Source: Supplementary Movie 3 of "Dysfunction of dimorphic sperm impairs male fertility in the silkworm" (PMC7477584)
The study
Silkworm males make two kinds of sperm, eupyrene (with a nucleus) and apyrene (without a nucleus). The authors use CRISPR/Cas9 to disrupt two genes, BmSxl and BmPnldc1, and examine sperm form, sperm behaviour in the male and female reproductive tracts, and male fertility.

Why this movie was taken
It is the wild-type reference for sperm in the spermatheca, the organ of the female tract that sperm enter after leaving the bursa copulatrix. It shows spermatozoa from the spermatheca of a female mated with a wild-type male; for the paper's dissections of mated females, mating lasted 4 h. There is one greyscale panel with no fluorescent marker or colour code; it looks like transmitted light, but the imaging mode is not stated. The paper's text does not say which individual filaments in the frames are eupyrene or apyrene. Scale bar 100 µm. Frame interval and total real time are not given, and no clock is printed.

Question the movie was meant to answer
After mating with a wild-type male, which sperm are present in the female's spermatheca, and how do they behave?

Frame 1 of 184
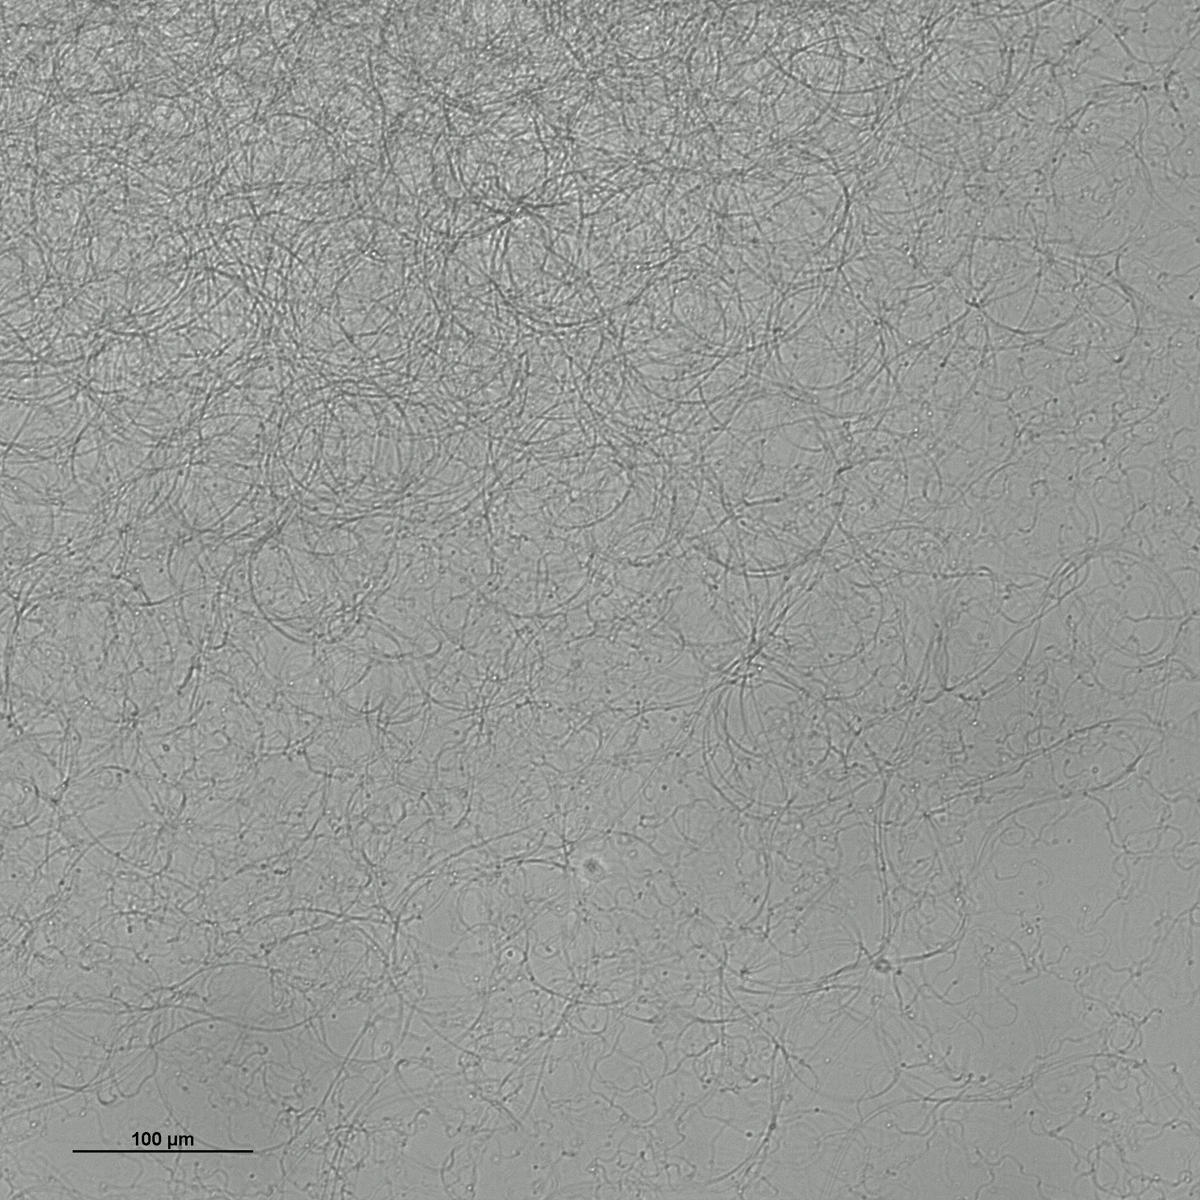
Spermatozoa released from a mated female's spermatheca fill this preparation as a tangled mat, dense at one side and thinning to scattered filaments. Two forms lie together. Long, smooth sperm curve into arcs and rings tens of micrometres across and meet at star-shaped convergence points; finer, kinked filaments, many with a dark knob at or near an end, run between them and are easiest to see where the mat thins. Eupyrene sperm carry the nucleus that fertilises the egg; apyrene sperm lack one, but eupyrene sperm need them to reach the spermatheca (PMC8970482).

The paper's other movies suggest which is which. Males lacking BmPnldc1 cannot deliver eupyrene sperm (PMC8970482), and the free sperm around the spermatheca of their mates are almost all fine and kinked. Males lacking BmSxl make no normal apyrene sperm, and their sperm in the bursa are smooth arcs. The smooth sperm here are therefore probably eupyrene and the kinked ones apyrene, although nothing here labels nuclei. If so, both types have arrived, and the eupyrene sperm are out of their bundles, since no intact parallel bundle is obvious. A single frame cannot show motility.

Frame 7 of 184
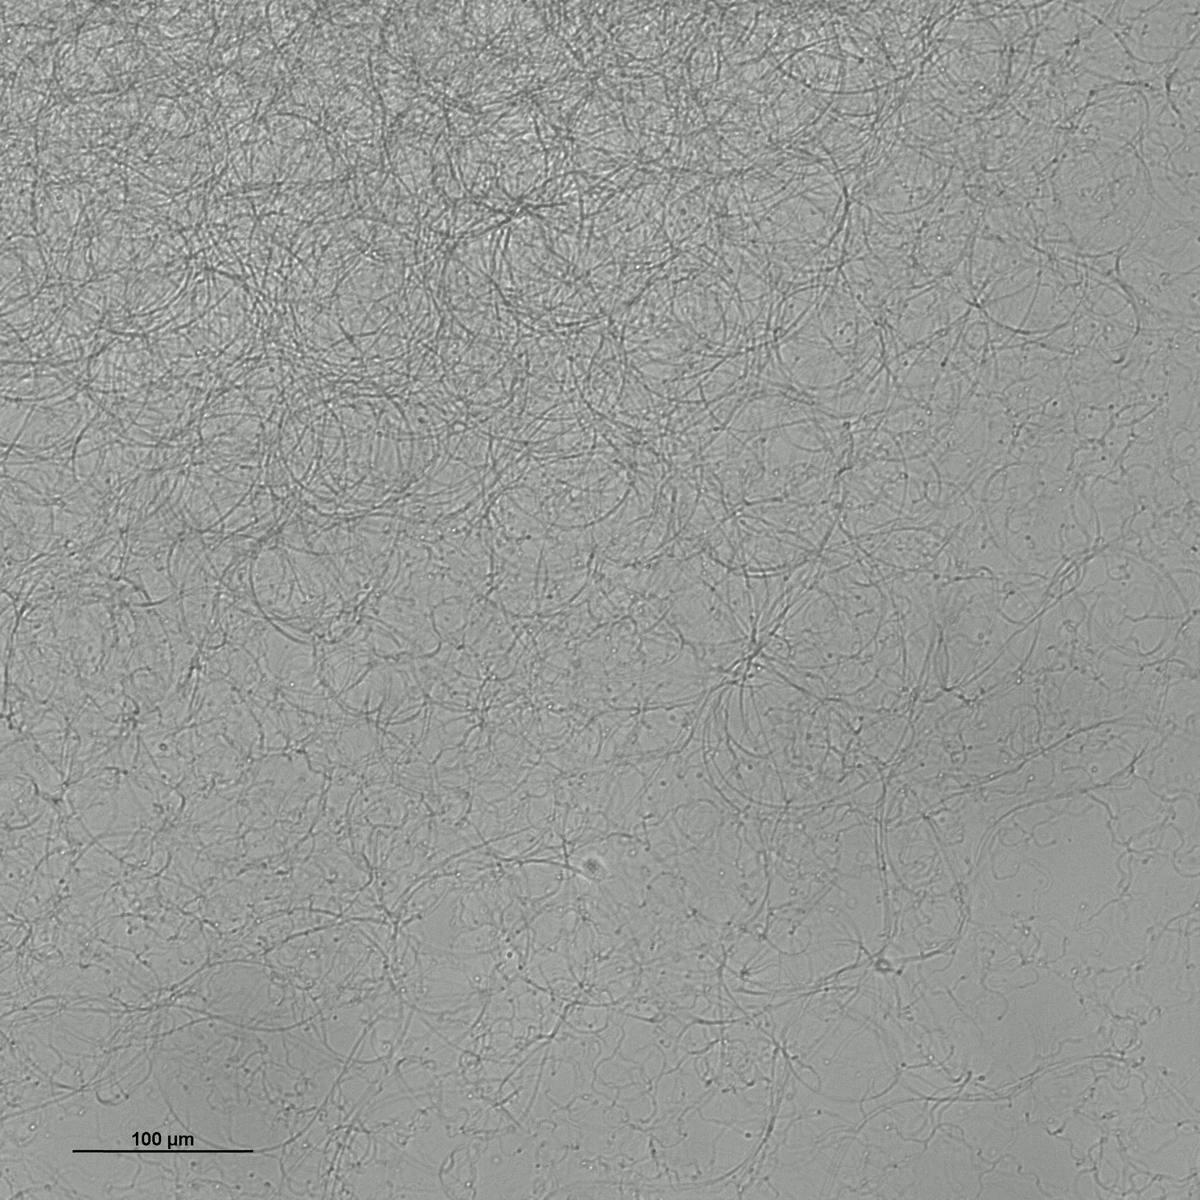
The two forms of sperm already behave differently. The kinked, probably apyrene, filaments change shape along their length and shift their dark ends, so many take up new postures between one frame and the next new view. The smooth, probably eupyrene, arcs keep most of their courses, and the star-shaped convergence points stay put. Because active filaments lie beside fixed arcs, drift or bulk flow cannot explain the changes. Flagellar bending, with dynein sliding the microtubule doublets of the axoneme, is the likely source.

Among moths, apyrene sperm begin to swim soon after transfer to the female, whereas eupyrene sperm move later and more slowly (PMC10926456), which fits this contrast. Smooth sperm shift slightly too, but busy neighbours may be pushing them. Even the active filaments stay within the tangle, so the bending gives little visible travel. No clock is available, and some consecutive frames nearly copy one another, so beat frequency cannot be estimated.

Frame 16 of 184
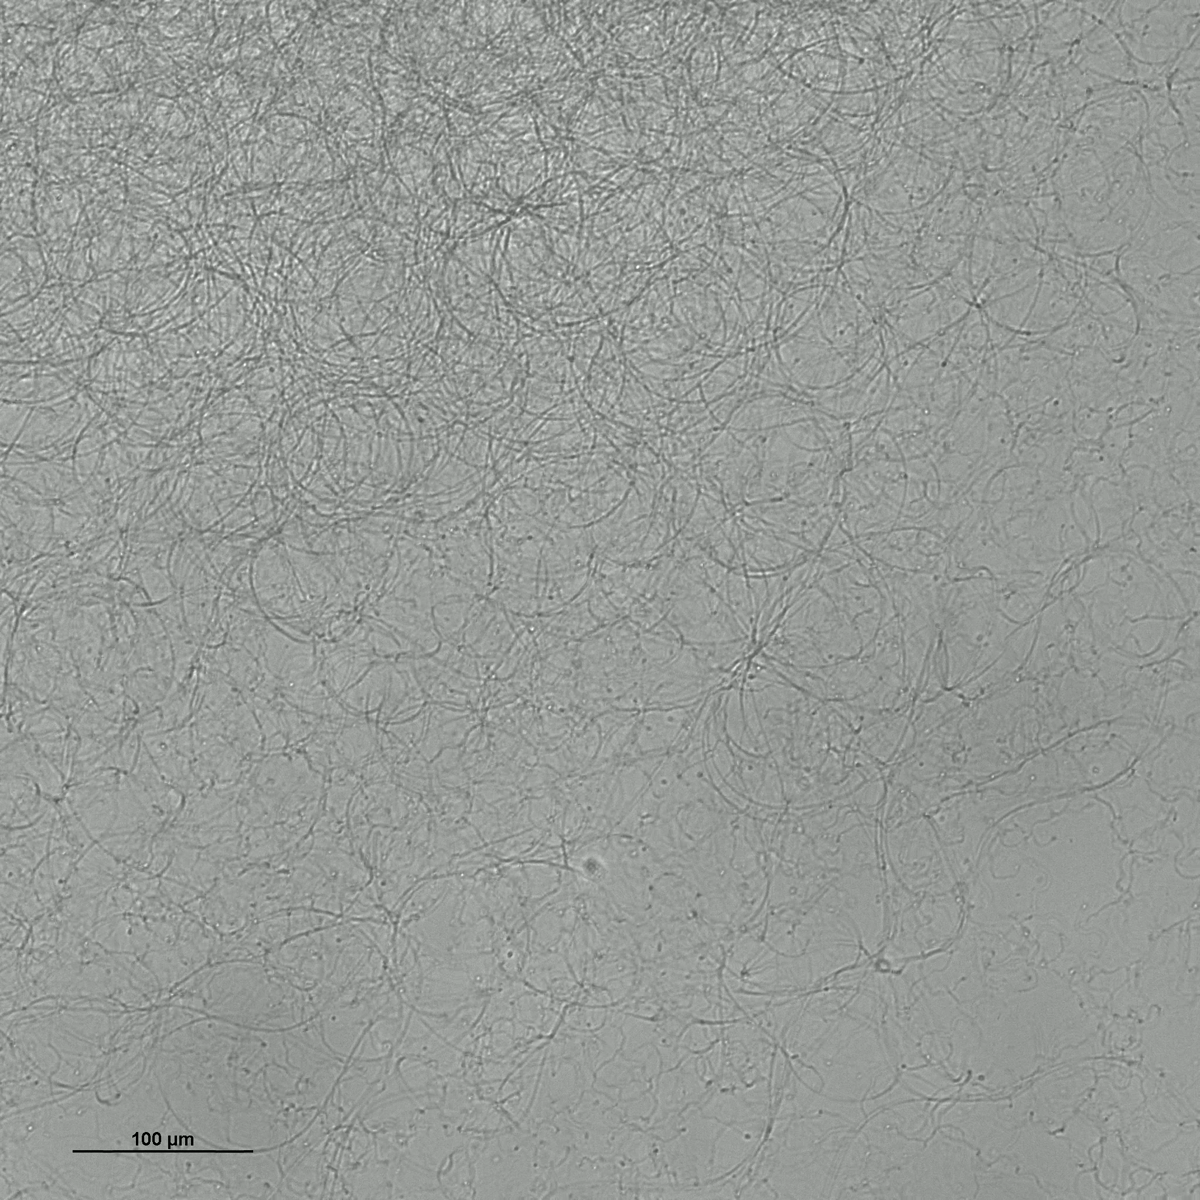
The kinked sperm keep flexing while the smooth sperm hold the framework of the mass. At the sparse side, kinked filaments take new bends and their dark knobs shift beside neighbours that hold their course. The long arcs, nested rings and star-shaped convergence points remain, and no sperm is seen dispersing. Activity therefore divides along sperm shape more than along density: even in sparse areas, where crowding is least, smooth arcs outlast the kinked postures around them.

This favours a difference in motility between the two types, with actively bending apyrene sperm and quieter eupyrene sperm. Stiffness could contribute, since a longer, stiffer flagellum is harder for its neighbours to move, and some smooth sperm may be stuck to the glass. A held flagellum can still have a working axoneme, so stillness here does not show that an eupyrene sperm is dead.

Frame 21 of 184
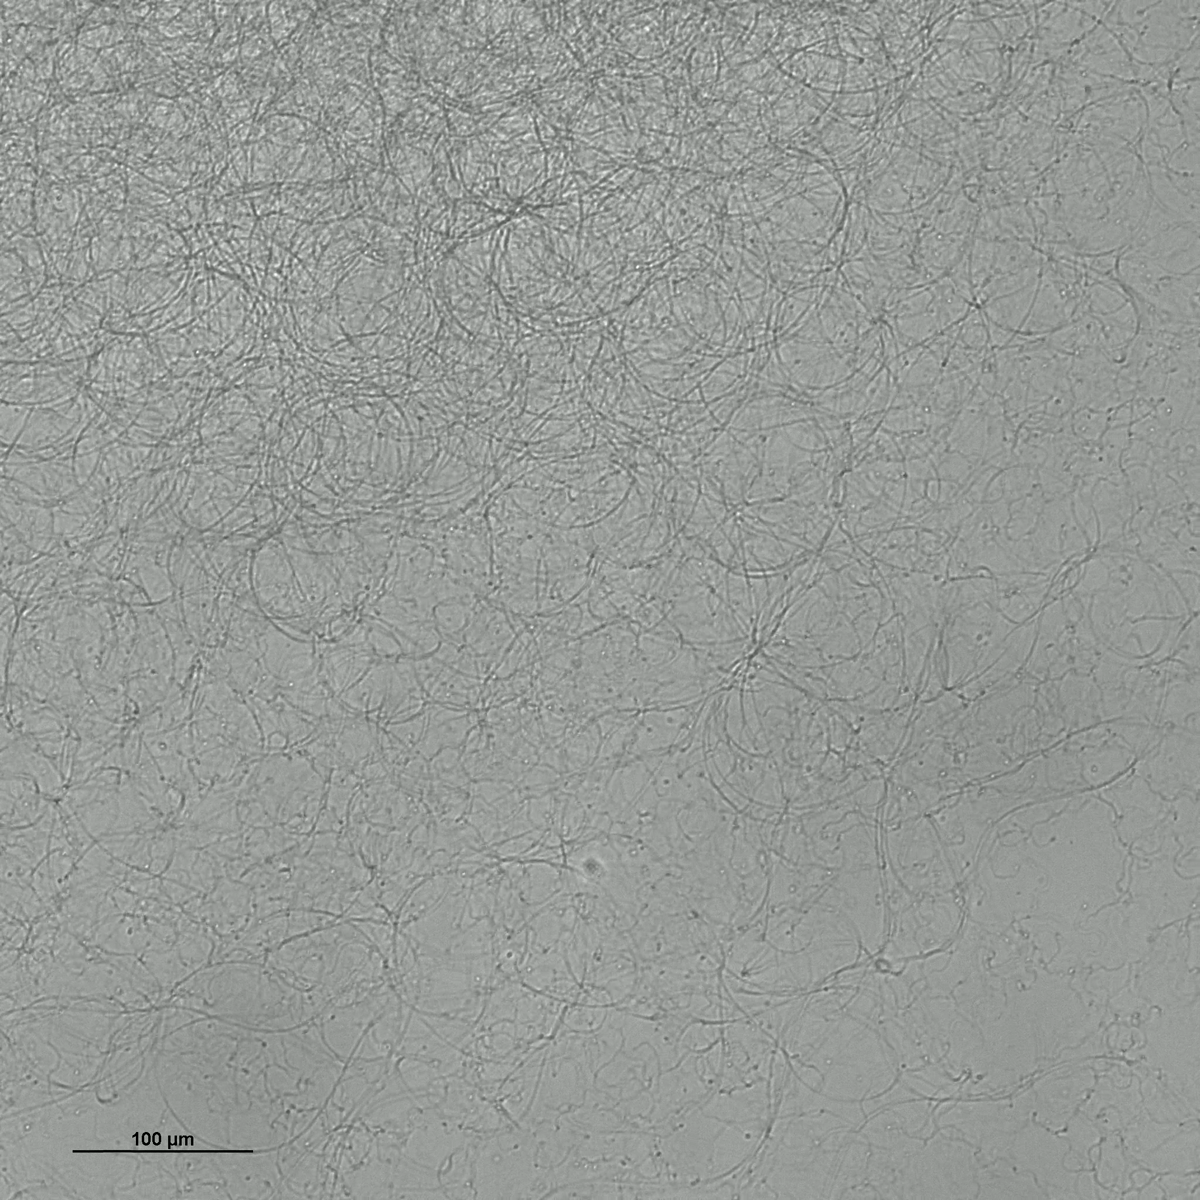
The smooth framework barely changes over this short interval, while kinked sperm continue to bend. On the rim of the large ring above the larger star-shaped convergence point, a dark strand that crossed at an angle now lies more nearly along the rim, and the convergence point stays put. The nested rings keep their places with only small shifts in crossings. Change beside fixed neighbours again favours local bending or sliding over bulk flow.

A smooth flagellum gliding along its own curve would leave its ring looking almost unchanged, because its shaft has no landmarks. Circular paths are common when sperm of other animals swim close to a surface, so the rings could be slow tracks as well as resting postures; no end of a smooth sperm can be followed here to decide. The kinked filaments give clearer evidence of motility, because their bends visibly change. No sperm is seen leaving the mat.

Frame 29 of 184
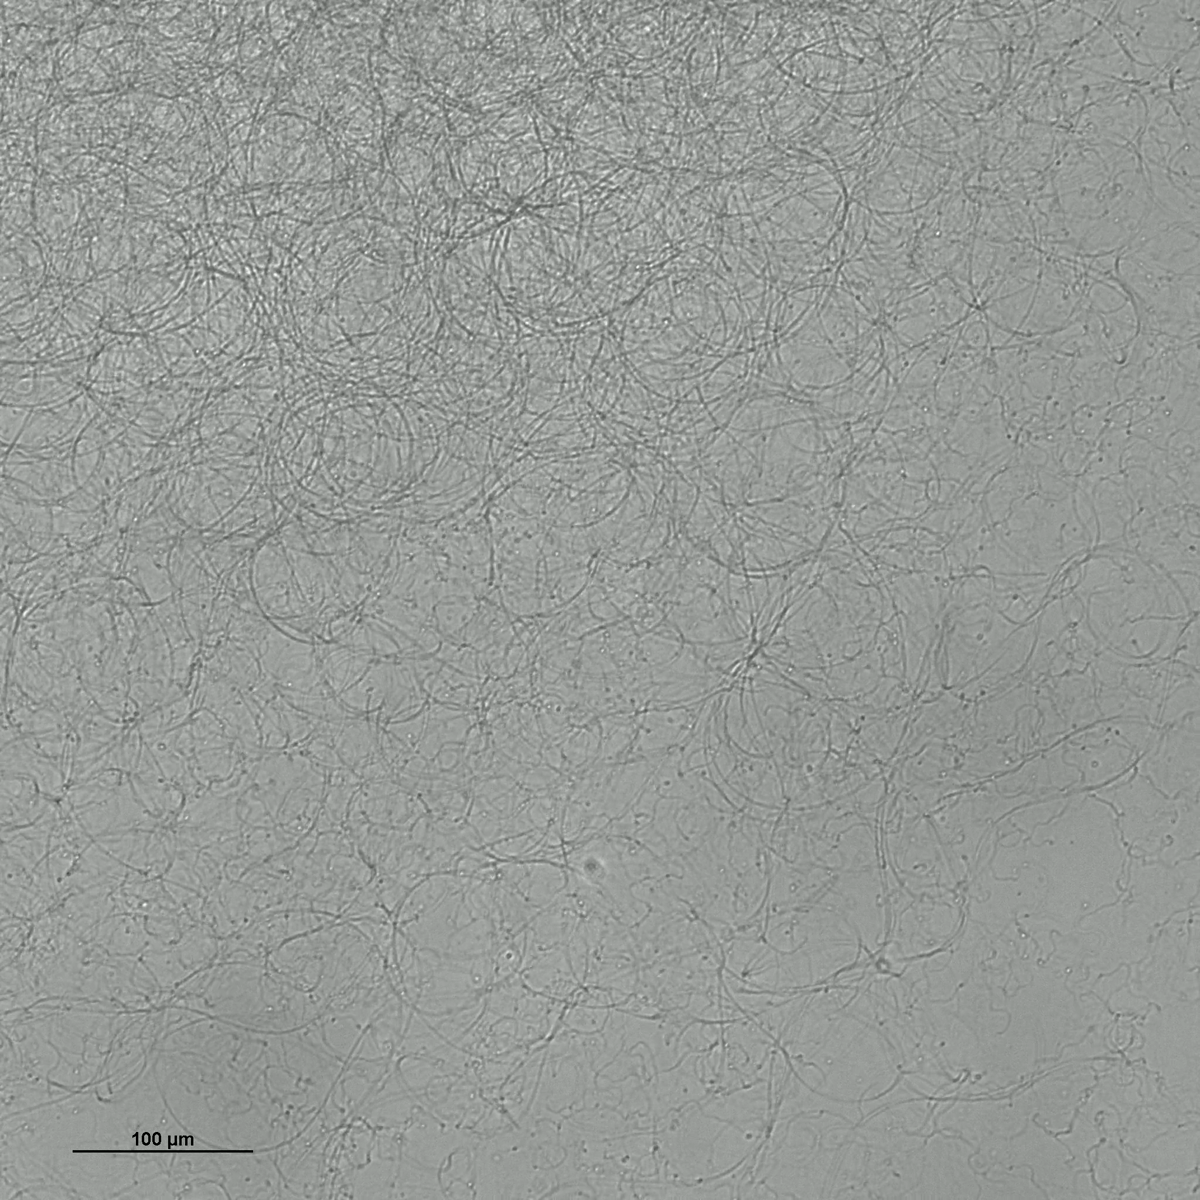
Kinked sperm go on changing posture while the smooth rings hold their positions. Among the nested rings, strands shift spacing and crossings in small steps, and one circle stands out more clearly at the end, but the array as a whole is no more ring-like than before. The broad loop just below and the main star-shaped convergence points stay, so flow through the preparation is a poor explanation.

At the sparse side, fine kinked filaments rearrange most: bends disappear from one place and appear in another, as expected of flagella with working dynein. The smooth strands could be moving weakly themselves or be nudged by these active neighbours, which lie across and among them. Such nudging may be a small view of how apyrene sperm affect eupyrene sperm when crowded together, but no force between the two is measured, and their help during migration happens before this stage.

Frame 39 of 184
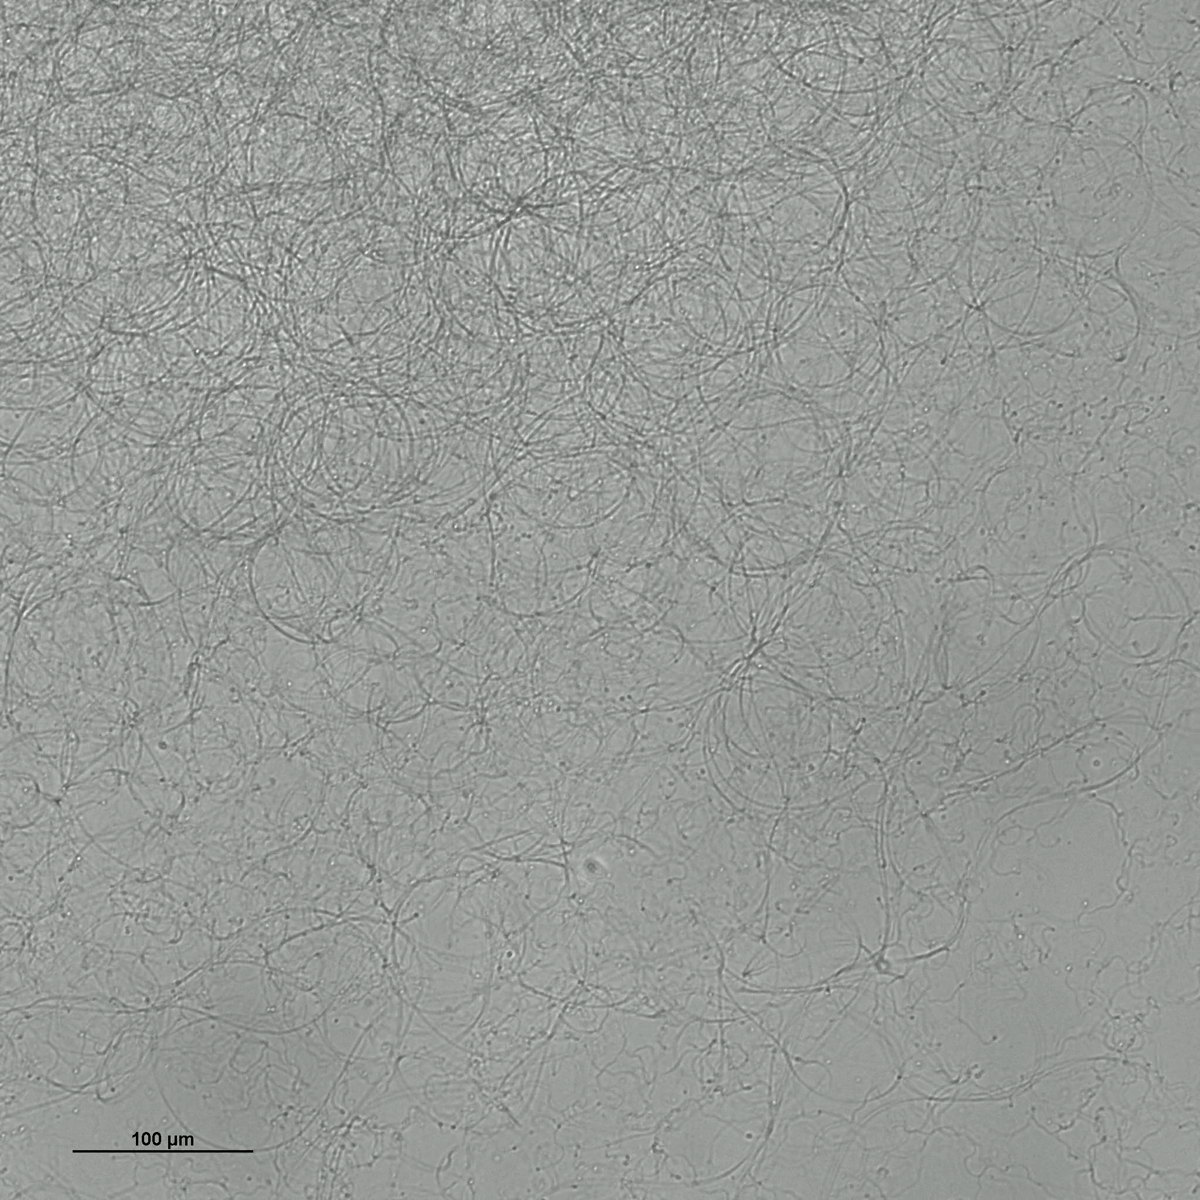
The smooth sperm keep their ring shapes, and the kinked sperm continue to reshape around them. The nested rings and the broad loop remain in place. At the sparse side, a thin ring about 65 µm across is also traceable, and its rim appears somewhat more continuous, so ring posture is not confined to the crowded mat.

Rings of similar size in separate places suggest that many smooth flagella share a preferred curvature. An asymmetric dynein-driven bend could set it, as could the elasticity of a long flagellum confined near a surface. The large ring above the convergence point is nearer 100 µm across, so neighbours or attachments probably also help set the curve. Kinked filaments make sharper and more variable bends and change faster, which strengthens the case that shape and behaviour separate two sperm types.

